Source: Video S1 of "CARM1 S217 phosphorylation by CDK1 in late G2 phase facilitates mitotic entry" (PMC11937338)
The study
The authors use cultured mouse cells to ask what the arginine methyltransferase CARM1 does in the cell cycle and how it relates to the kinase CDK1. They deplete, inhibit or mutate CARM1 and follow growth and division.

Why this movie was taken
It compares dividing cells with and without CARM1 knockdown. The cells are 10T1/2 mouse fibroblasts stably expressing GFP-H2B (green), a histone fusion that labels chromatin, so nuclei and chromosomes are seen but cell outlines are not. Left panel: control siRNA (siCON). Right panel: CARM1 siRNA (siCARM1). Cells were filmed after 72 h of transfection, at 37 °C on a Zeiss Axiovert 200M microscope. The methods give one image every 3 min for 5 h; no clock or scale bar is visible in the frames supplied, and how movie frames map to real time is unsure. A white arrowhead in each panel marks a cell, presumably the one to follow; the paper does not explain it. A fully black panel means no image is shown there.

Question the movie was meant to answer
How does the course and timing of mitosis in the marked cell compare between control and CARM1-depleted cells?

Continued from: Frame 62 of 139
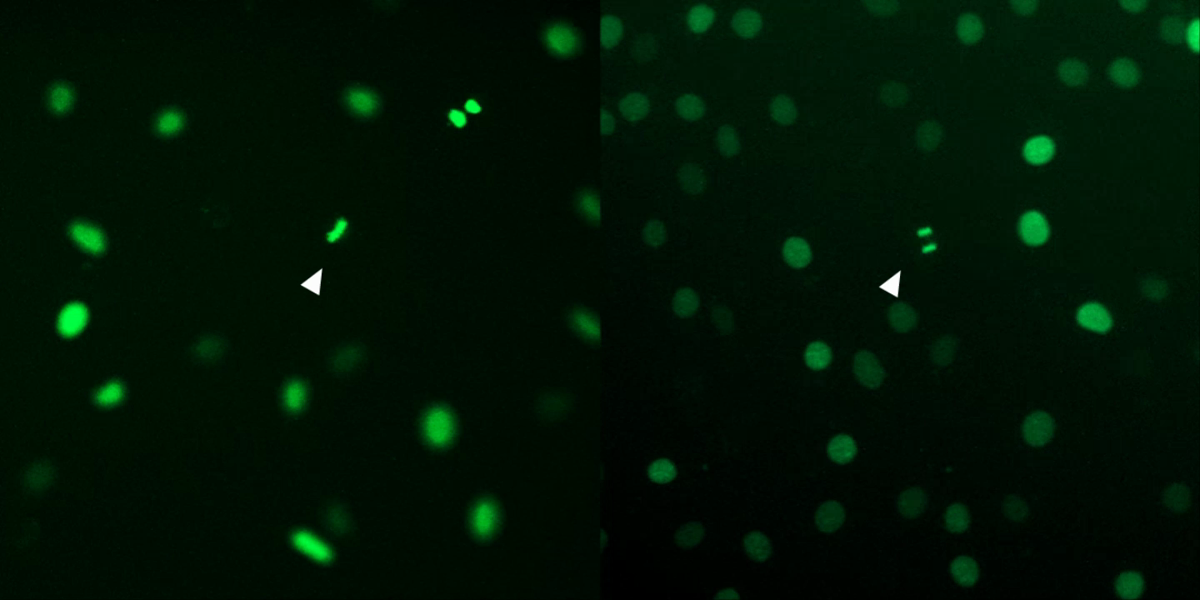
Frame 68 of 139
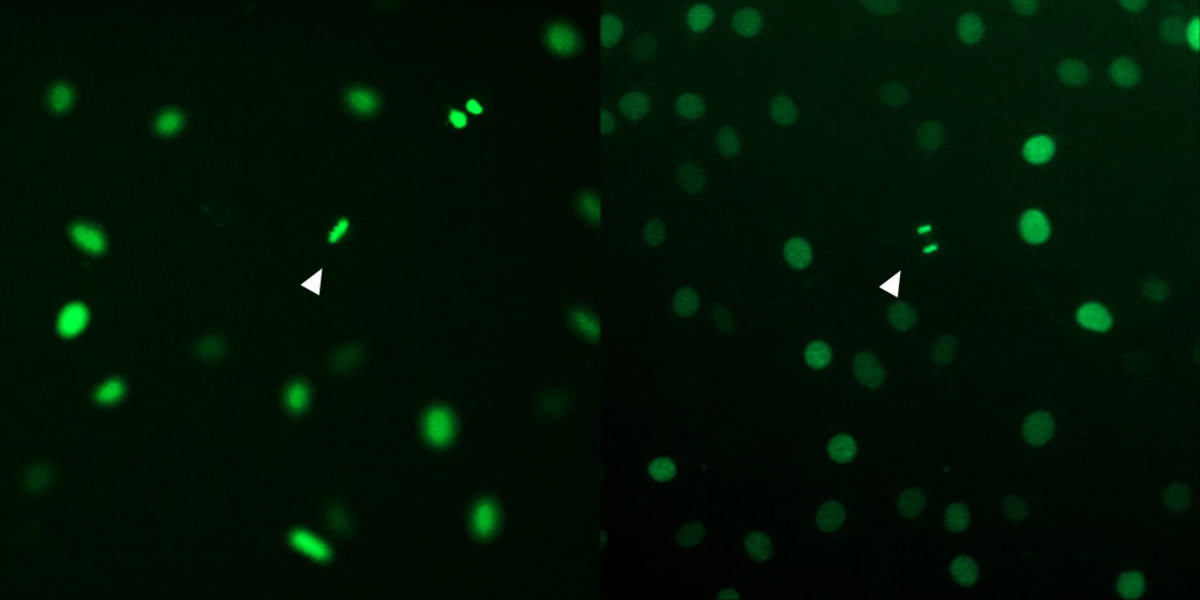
The CARM1-depleted cell is continuing anaphase, with its sister chromatid sets about a fifth further apart but still thin, bright and roughly parallel. Most of the separation happened in the previous step, which fits a fast early phase followed by slower movement as kinetochore fibres finish shortening and the spindle elongates. Both sets stay compact, so decondensation has not visibly begun. A faint, narrow strand of GFP-H2B still spans the gap at less than a tenth of the sets' brightness. It may be a thin chromatin bridge from sister arms not yet fully untangled, though such weak signal could also come from free reporter in the midzone.

The marked control cell remains in metaphase. Its curved plate has straightened, probably because chromosomes oscillate under opposing kinetochore pulls or the plate has tilted slightly, and the sisters have not separated. At 3 min per step it is about 18 min past visible prometaphase onset, still short of the roughly 24 min the knockdown cell took to reach anaphase, so no timing difference can be claimed yet.

The unmarked control cell's sister sets barely moved in this step and still have some signal between them, so a faint link in anaphase is not peculiar to depletion.

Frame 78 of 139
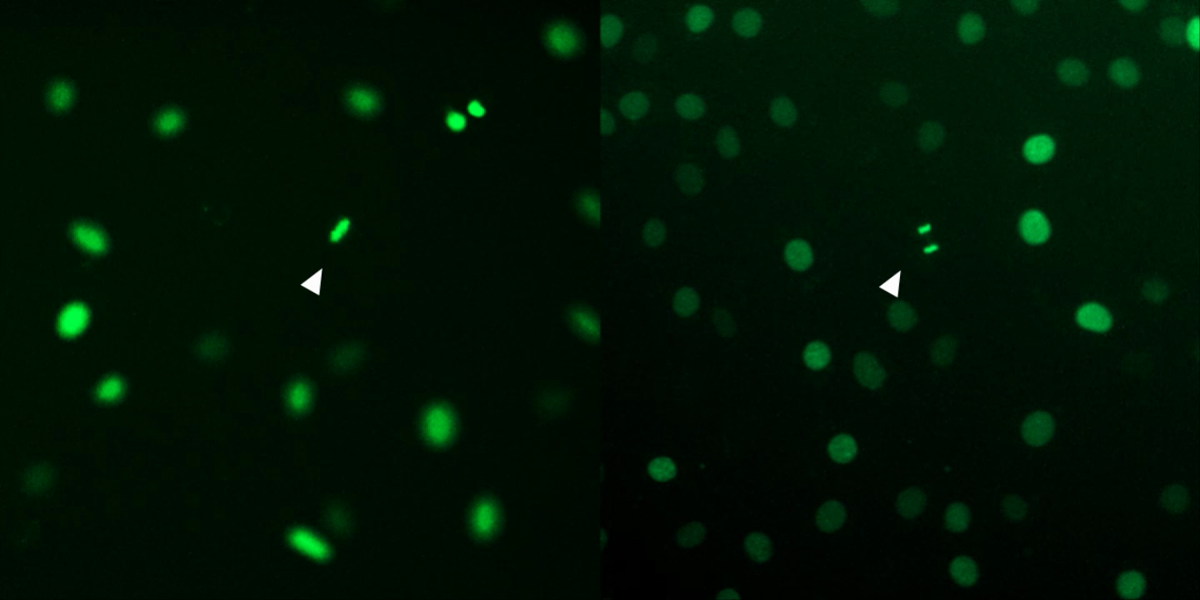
The control cell is still holding its sister chromatids together at metaphase. Its plate has become slightly smoother and more compact, probably as the last chromosomes settle under balanced kinetochore tension, but no gap has opened. It is now about 21 min past visible prometaphase onset at 3 min per step, close to the roughly 24 min the CARM1-depleted cell took to reach anaphase. The next step or two should show whether the two durations differ, and so far there is no sign that depletion lengthens this stage.

The CARM1-depleted cell's sister sets keep nearly the same spacing and remain thin and compact even though a new image appeared. Fast poleward movement has therefore probably ended, although slower spindle elongation may follow, and nuclear reassembly is not yet visible. The faint strand between the sets persists.

The unmarked control cell's sister masses are slightly further apart and rounder, which fits late anaphase passing into telophase; cytokinesis cannot be judged from chromatin alone.

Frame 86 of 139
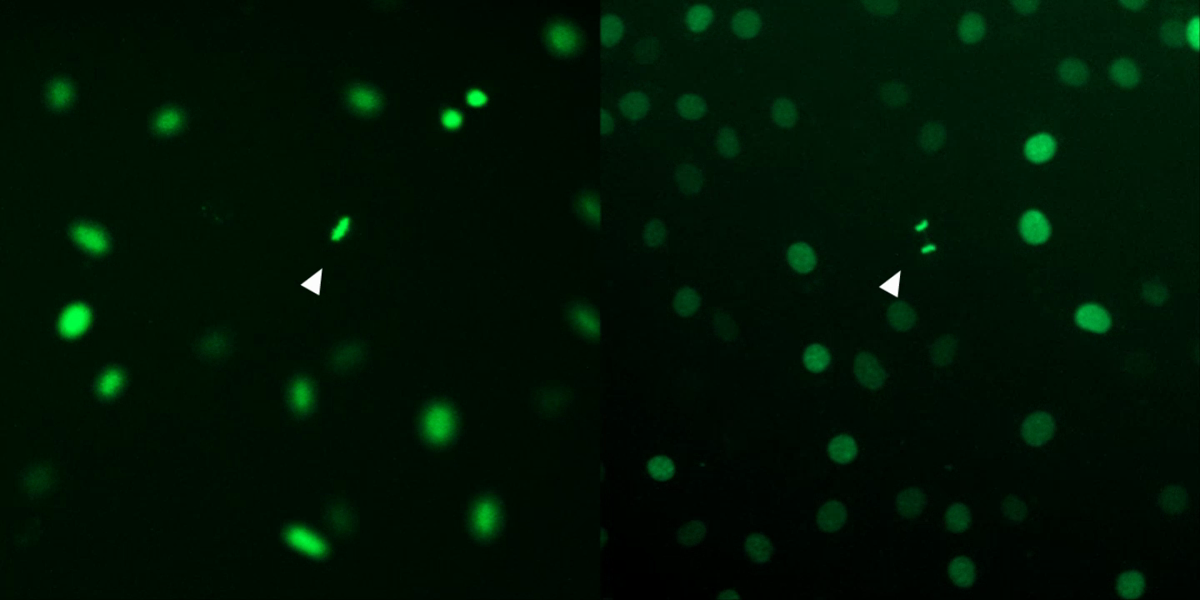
The control cell is still in metaphase, its sister chromatids held together in one tight, edge-on plate of essentially constant width. The APC/C has probably not yet been fully activated. Two more image changes put it about 27 min past visible prometaphase onset, at 3 min each. It has therefore outlasted the roughly 24 min the CARM1-depleted cell took to reach anaphase, so this pair argues against depletion prolonging mitosis. The difference is small, and one pair cannot show that depletion shortens it.

The CARM1-depleted cell's sister sets have moved about 14% further apart as thin, compact bars, consistent with slow late-anaphase spindle elongation after a brief plateau. Decondensation is still not visible. The faint strand between them has stretched with the gap and is now clearer, as a thin chromatin bridge would do. In other cells such bridges come from unresolved DNA entanglements and must be resolved before cytokinesis (PMC9700735).

The unmarked control cell's daughter masses have moved clearly apart, by well over a third, and the signal between them has faded to background halo. Continued spindle elongation or daughter cells moving apart could drive this; their rounded chromatin suggests telophase.

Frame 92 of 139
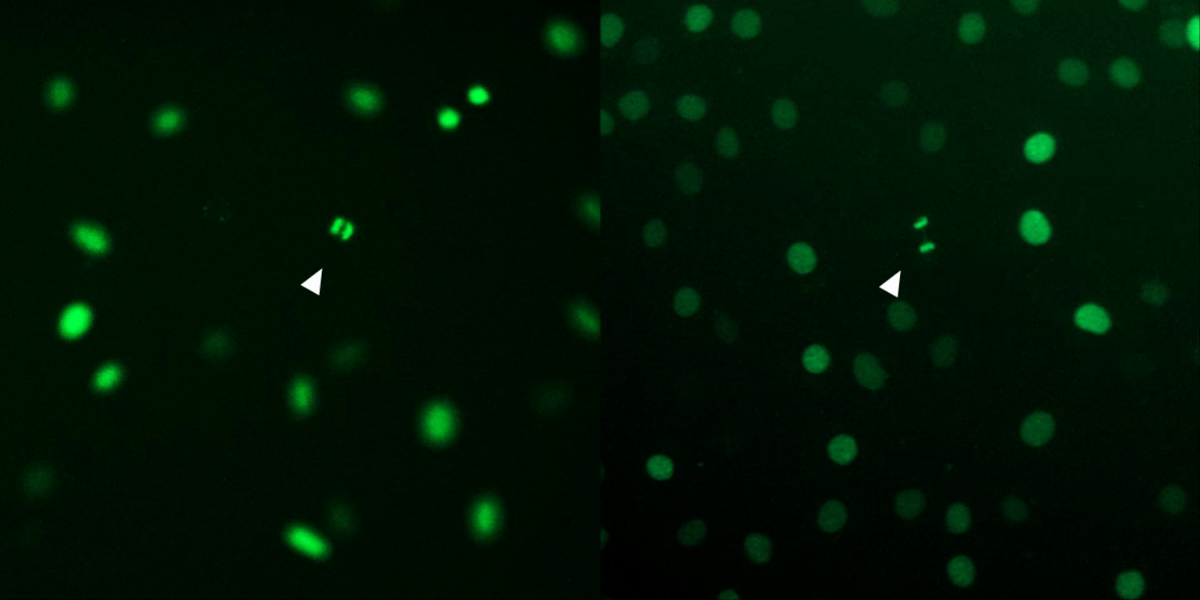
The marked control cell has entered anaphase. Its tight plate persisted until the latest image change, then split lengthwise into two short parallel bars with a narrow gap. The clean split confirms an edge-on metaphase plate and suggests that the spindle checkpoint has been satisfied, with APC/C freeing separase to cut cohesin. At 3 min per step, this took about 30 min from visible prometaphase onset, against about 24 min for the CARM1-depleted cell. Each boundary is uncertain by about a step, so the totals are close, but they divide differently: the control formed a tight plate after about 12 min and held it for about 18, whereas the depleted cell took about 21 min to form one and split it within about 3. This pair gives no sign that depletion prolongs mitosis overall and cannot establish that it shortens it; tilt could hide an earlier plate in the depleted cell.

The CARM1-depleted cell's sister sets keep nearly the same spacing about 15 min into anaphase. They have become slightly broader and dimmer, which may be the first decondensation. The unmarked control's daughter chromatin masses have moved further apart, consistent with telophase.

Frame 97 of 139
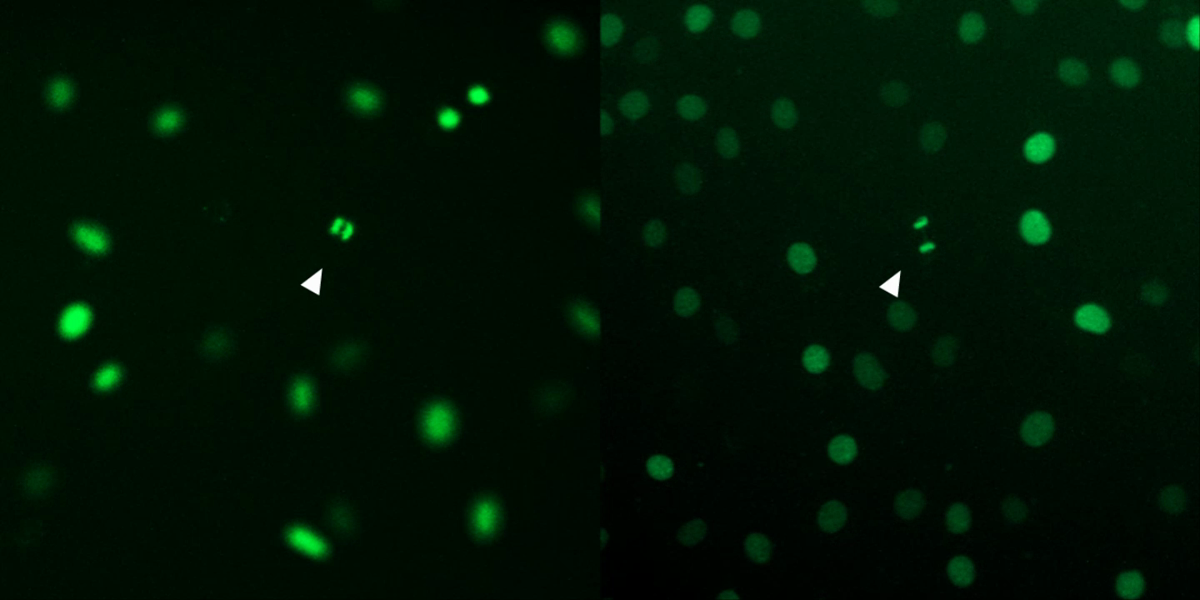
No cell visibly advanced over this interval. The marked control cell keeps its two freshly separated sister sets at the same narrow gap, the CARM1-depleted cell keeps its wider-spaced, slightly softened bars, and the unmarked control's rounded daughter masses stay where they were.

The control cell makes a real pause unlikely, because early anaphase is the fastest phase of chromosome movement: once cohesin is cut, shortening kinetochore fibres would widen so small a gap within a minute or two. The movie is therefore most likely holding one acquisition again, and no biological time should be added. The estimates stay at about 30 min from visible prometaphase onset to anaphase in the control and 24 min after depletion, and the knockdown cell's slight softening is neither strengthened nor weakened. The next new image should show how far the control sisters travel in one step, for comparison with the knockdown cell's rapid early separation.

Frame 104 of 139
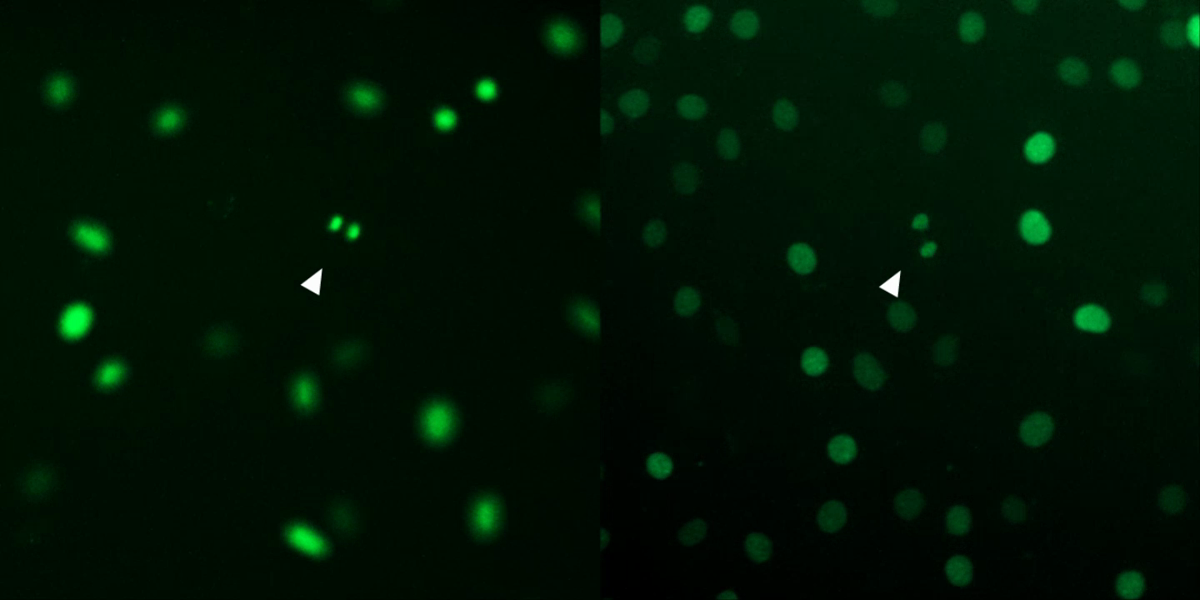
The CARM1-depleted cell is probably passing from late anaphase into telophase. Over two new images its sister chromatin sets swell from thin bars into plumper, dimmer ovals. Each set roughly doubles in area while its total GFP-H2B signal stays nearly constant, and neighbouring nuclei stay equally sharp, so the same chromatin is spreading through more space and focus is not the cause. This fits decondensation as phosphatases reverse CDK1 phosphorylation and envelopes re-form around each set, although the reporter cannot show the envelope. At 3 min per step it is clear by about 18 min after anaphase onset, so slow mitotic exit is not supported. The sets also move about 17% further apart, so elongation or daughter-cell separation continues, and the faint strand between them fades towards background, probably as the bridge resolves or thins below detection.

The marked control cell is continuing anaphase. Its sister sets moved apart mostly in the first new image and only slightly in the next, repeating the fast-then-slow pattern of the knockdown cell. They remain compact with no lagging chromatin, though a strand as faint as the knockdown cell's could be lost in the glow between such close, bright sets.

The unmarked control's rounded daughter masses have moved further apart but stay bright and compact.

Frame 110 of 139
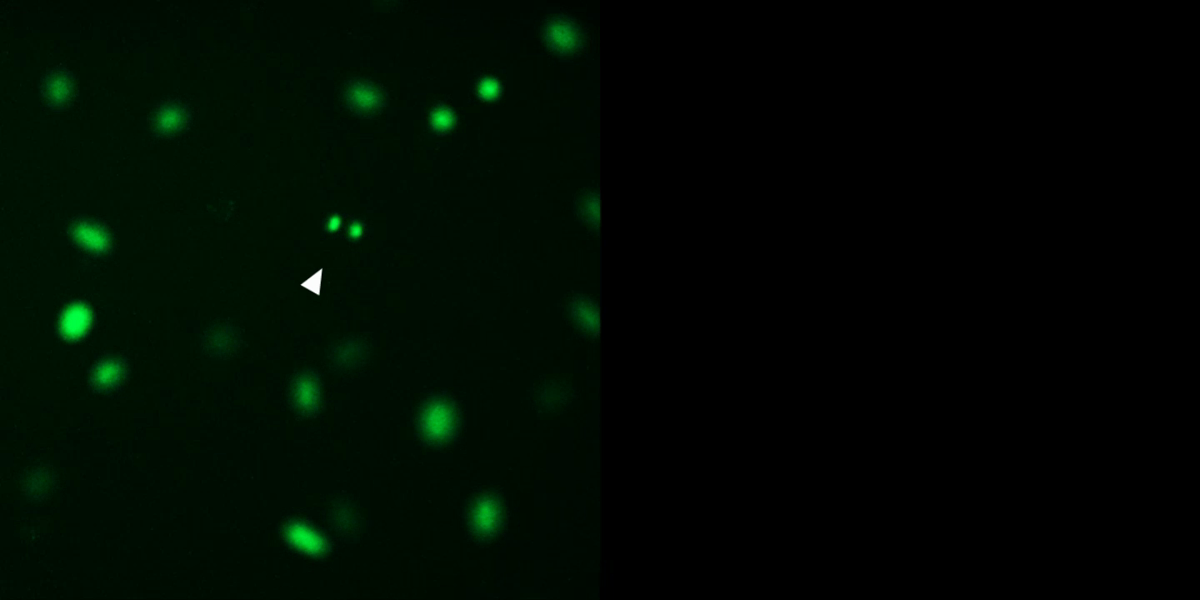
The control cell is still in anaphase. Its sister chromatid sets hold position and then move slightly further apart in the single new image, about 9 min after anaphase onset at 3 min per step. This small gain fits late spindle elongation after the faster initial separation. Both sets remain bright and compact, so decondensation has not visibly begun.

The CARM1-depleted cell's sequence ends here, because its panel is now black. It was last seen with two separate, plumper chromatin sets, unchanged from the previous note, so probable telophase remains its final stage. Its return to interphase nuclei therefore cannot be timed or compared with the control's. The similar intervals from prometaphase to anaphase, about 24 and 30 min, are unaffected.

The unmarked control's daughter chromatin masses have moved further apart, probably as the daughter cells spread and separate. They still look dense about 36 min after anaphase began, but the control field has lost focus since the start and this cell's signal was saturated for much of its division, so its decondensation cannot be timed or used as a standard for the depleted cell.

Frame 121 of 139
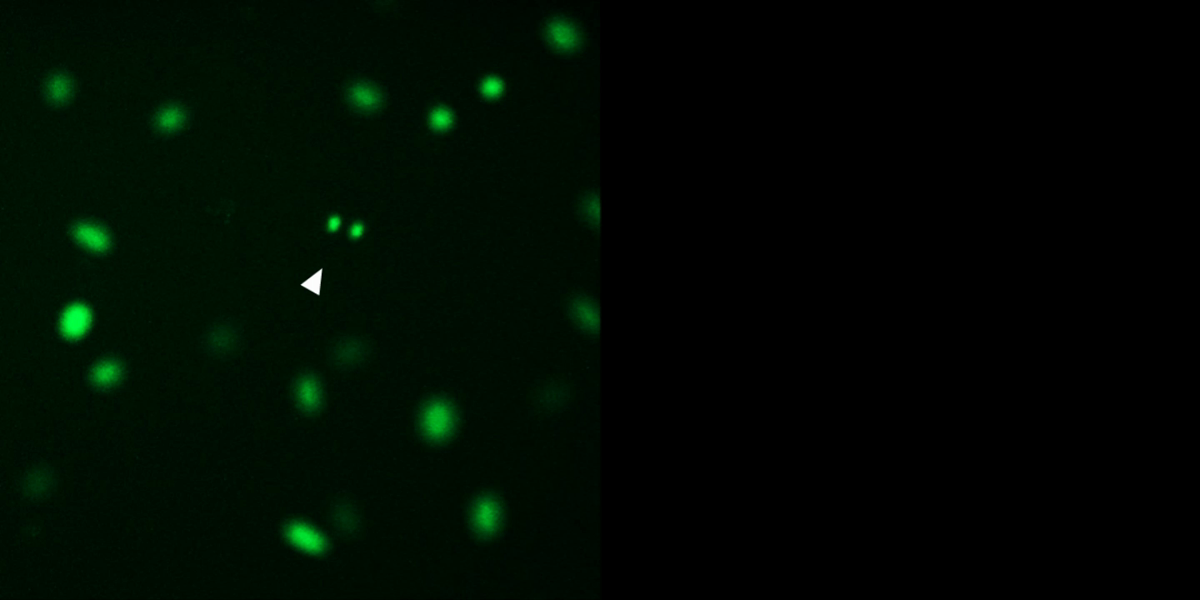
The marked control cell is finishing chromosome separation. Its sister chromatid sets barely moved in the single new image, about 12 min after anaphase onset at 3 min per step, so kinetochore-fibre shortening is probably complete and any remaining spindle elongation is slow. Both sets are still small, dense ovals with no lagging chromatin between them. The chromosomes therefore have not visibly decondensed, and CDK1 substrates on chromatin are probably only partly dephosphorylated.

The CARM1-depleted cell also paused in its separation and kept compact sets until about 12 min after its own anaphase onset, with the first softening at about 15 min and clear swelling by 18. The control has not yet reached a comparable point, so its compactness shows no difference in mitotic exit, and the knockdown panel remains black.

The unmarked control's rounded daughter chromatin masses moved slightly further apart in the same step. They remain compact, consistent with telophase or early G1 daughters moving apart, though cytokinesis cannot be seen with this reporter.

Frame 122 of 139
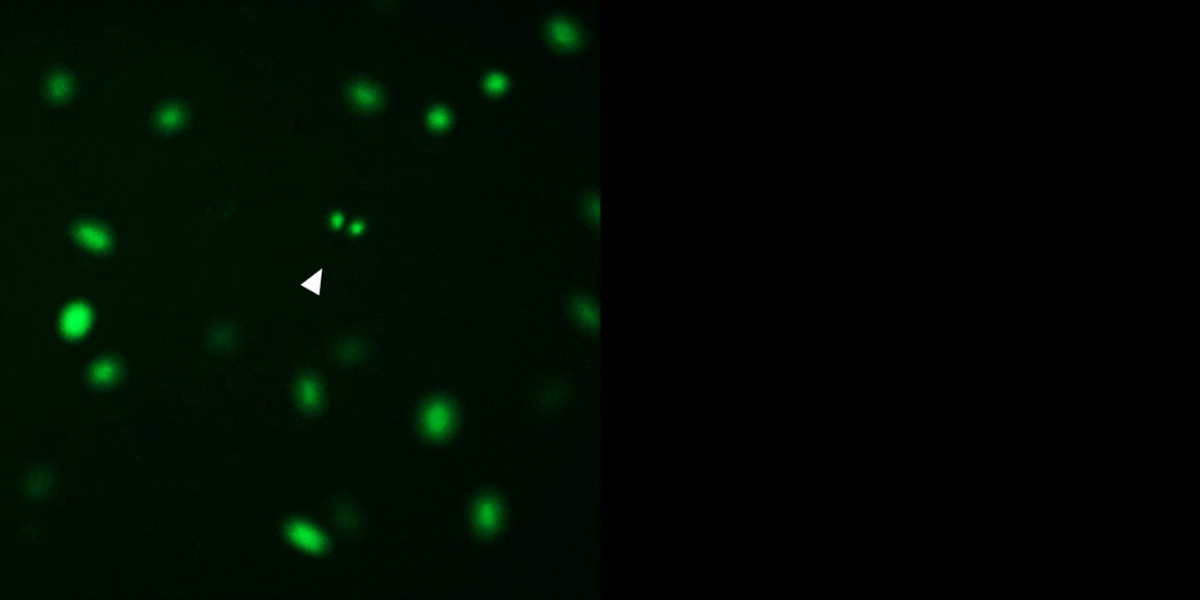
The marked control cell has probably finished anaphase and is entering telophase. In the one new image, about 15 min after anaphase onset at 3 min per step, its sister chromatin sets no longer move apart but sit slightly closer together. They have also turned from parallel to a shallow V. Their axis has probably tilted out of the image plane as the daughter cells reorient, which would shorten the apparent gap without the chromosomes moving back. Bending of the midzone around a cleavage furrow is another possibility, which this reporter cannot show.

Both sets look a little softer and dimmer without covering more area. That could be the start of decondensation, but neighbouring interphase nuclei soften slightly too, so focus may explain it. The CARM1-depleted cell first softened at about the same point, 15 min after its anaphase onset, so no difference in mitotic exit is visible.

The unmarked control's daughter chromatin masses have moved clearly further apart, probably as the daughters spread and migrate in late telophase or early G1.

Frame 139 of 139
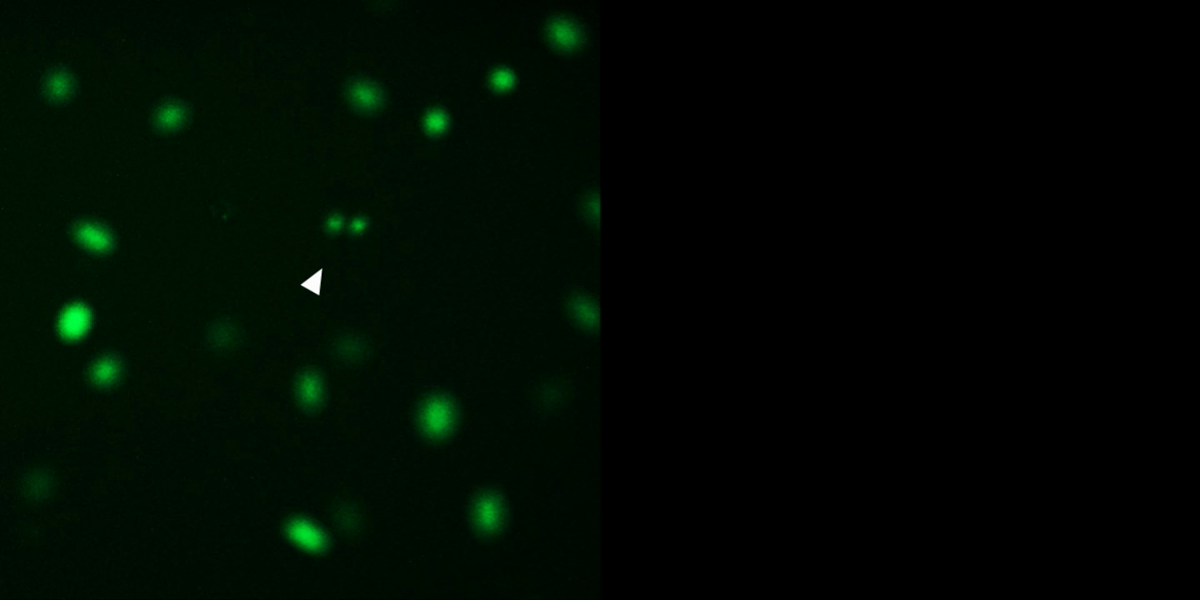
The marked control cell is probably in telophase, but its decondensation is not clearly shown. Over two new images, about 18 and 21 min after anaphase onset at 3 min per step, its daughter chromatin sets become dimmer, softer spots, first drawing slightly together and then apart again. Neighbouring nuclei dim far less over the same time, so something specific to this cell is changing. However, the sets gain little area and lose about a quarter of their total GFP-H2B signal. In the depleted cell, true swelling doubled the area and conserved the signal. The control sets are therefore probably also leaving the focal plane as the daughters tilt and respread, in a field that has been losing focus throughout.

Exit timing thus cannot be compared closely between the two cells. From prometaphase to anaphase the control took about 30 min and the depleted cell about 24. If both panels were started at a matched prophase stage, the control's extra 9 min before prometaphase would make depleted mitosis shorter overall, mostly early on; that alignment is unknown, and one pair cannot establish it.

The unmarked control's daughter nuclei keep moving apart.

